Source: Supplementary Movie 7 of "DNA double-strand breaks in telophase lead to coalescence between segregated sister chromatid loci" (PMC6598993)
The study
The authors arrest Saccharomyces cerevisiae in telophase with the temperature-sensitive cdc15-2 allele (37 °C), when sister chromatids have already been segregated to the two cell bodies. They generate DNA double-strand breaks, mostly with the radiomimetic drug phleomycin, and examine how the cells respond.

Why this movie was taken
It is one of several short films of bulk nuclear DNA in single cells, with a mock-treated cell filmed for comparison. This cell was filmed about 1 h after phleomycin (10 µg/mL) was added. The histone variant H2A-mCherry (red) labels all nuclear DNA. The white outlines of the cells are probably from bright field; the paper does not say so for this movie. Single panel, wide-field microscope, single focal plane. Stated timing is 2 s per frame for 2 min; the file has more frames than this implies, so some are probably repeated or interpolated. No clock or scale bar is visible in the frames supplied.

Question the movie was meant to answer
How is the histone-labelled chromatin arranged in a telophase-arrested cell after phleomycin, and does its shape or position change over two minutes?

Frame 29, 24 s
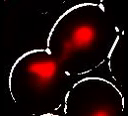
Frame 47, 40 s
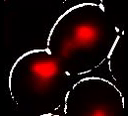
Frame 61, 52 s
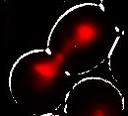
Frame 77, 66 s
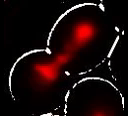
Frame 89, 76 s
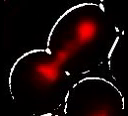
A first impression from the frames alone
A knobbed finger of chromatin shoots into the neck within seconds, from the stalled sister mass that had lacked one. Seen: the smaller body's mass is compact at 41 s, its neck-facing corner sharpens at 44 to 47 s, and by 51 to 52 s a narrow stalk ending in a knob occupies the neck, where a dark gap lay at 40 s. Most of the mass stays behind. Known: repair synapsis usually takes minutes, whereas microtubule and envelope forces act within seconds. Inference: a local attachment, such as a pole, a telomere or rDNA cluster, or an envelope tether, is pulled back toward the sister, so regression after damage could begin as a thin advance guard rather than whole-nucleus movement. A tilt into the focal plane remains the main alternative.

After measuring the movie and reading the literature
Chromatin bulge pops into yeast bud neck
In one DNA-damaged yeast cell stalled at the end of division, a thin, knob-tipped piece of chromatin leaves one of the two separated DNA masses and enters the neck between the cell bodies within about 15 seconds, an event the authors themselves picture and describe as the origin of a bulge.

What is missing comes first: there is no z-stack, no pole or envelope label, and no second film of this class, so tilt is not fully excluded, the cause is untested, and the event counts as 1 of 1 cell.

Can chromatin that has already been segregated send a thin piece back toward its sister within seconds? In this phleomycin-treated, telophase-arrested cell it appears to. Until about 41 s the DNA mass in the smaller cell body ends at the neck. Its edge then advances about 13.5 px in 16 s, and a knob separated from the mass by a dimmer stalk is visible by 51-57 s and stays to the end. Only 59 frames are real; the advance spans about eight of them, with steady outlines.

Movement or focus? Corrected for fading, the neck gains 0.068 of the signal while the smaller mass loses 0.078, and the total fades at the same rate before and during the event. That favours relocation. Against it, the cores are saturated early, edges soften, and the masses' shares shift by about 0.03 later with no new finger. I put relocation at about 80%.

The first reader's picture needs one correction. The neck did not lack a connection: a faint bridge from the larger mass already reached toward it, and that mass had shifted outward beforehand. The finger fills the last gap.

The same measure gives at most 3 px in the one mock cell and 5.5 px in two phleomycin cells of the paper's other class. So 0 of 3 other cells show it; two of those were damaged too, and two minutes of filming does not tie the finger itself to damage. The link to damage comes from the paper's counts of bulgy bridges, about 48% against 10%.

What drives the finger cannot be told from histone label. A pole is plausible because poles often move ahead of centromeres (Fig. 5c), but none is labelled here. Rad52-dependent repair is unlikely, since bridges form without it. Regression by a thin advance guard is untested.

The finding is not new. The caption for this movie says the bulge arises when part of the chromatin pops up from one of the segregated masses. Fig. 3e shows this same cell with arrowheads from 60 s, and Supplementary Fig. 5a gives further bulgy examples. What is added is a tip advance, a signal balance, and the preceding shift of the other mass. The observation is sound, the mechanism is open, and the result is in the source paper.

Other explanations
1. A pre-existing finger tilts or rotates into the focal plane (about 15%). For: single plane, edge softening, neighbour fading, share drifts elsewhere. Against: progressive tip, and gain matched by the parent's loss. Not excluded.
2. Motion unrelated to damage (about 20% as the driver). Against: mock tips move 3 px at most in 17 s, and bulgy bridges are about 48% versus 10% of cells in the paper's Fig. 3d. For: the filmed control is 1 mock cell, and 2 of 2 phleomycin cells of the other class also lack the finger, so damage alone does not predict it over two minutes.
3. A spindle pole entering the neck and dragging chromatin (cannot tell). For: captions of Movies 13-14, Fig. 5c. Against: no label in this film; the paper calls centromeres sharing one body very rare after phleomycin.
4. Tension or a tether pulled by the larger mass's outward shift (cannot tell). Timing only, one event.
5. Recombination-driven bridge (unlikely). Against: bridges form without Rad52, about 38% gross or bulgy in phleomycin (Fig. 4e, read from the plot).
6. Splice, interpolation or drift (under 3%): checks.

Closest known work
PMC6598993 (source, opened): nearest; same cell, same event, same reading of its origin. Left as new: only a tip advance in pixels, a signal balance, and the prior shift of the other mass.
PMC5633387 (opened at passages): histone-labelled bridges and dynamic closely spaced masses in top2 mutants, arising in anaphase without added breaks. The source says it had seen bulgy bridges before in top2 and cdc14 mutants, always from metaphase-anaphase transitions.
PMC4723626 (opened at passages): chromosome XII bridge at the cdc14 block, unresolved, not formed after segregation.
PMC12604858 (opened at passages): same group's follow-up; cites anaphase regression and coalescence; no finger in the passages read.

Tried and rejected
A local-maximum (bulge prominence) score gave nonzero values in the mock cell (maximum 0.17, against 0.25 here), where a bright line at the neck stands in the kymograph, so it does not separate the movies cleanly and is not used as evidence of absence; the tip measure was used instead. At the 0.55 threshold the tip here jumps between knob and stalk (17.5 px at 78-93 s), so only the 0.45 value, which finds the visible event at 43-59 s, is quoted. The uncorrected balance showed the parent losing more than the neck gained; the corrected shares replace it. Micrometres were dropped for want of a resolved scale. Searches found no earlier report of such fingers after breaks outside this group; they cover only titles and abstracts of open papers.

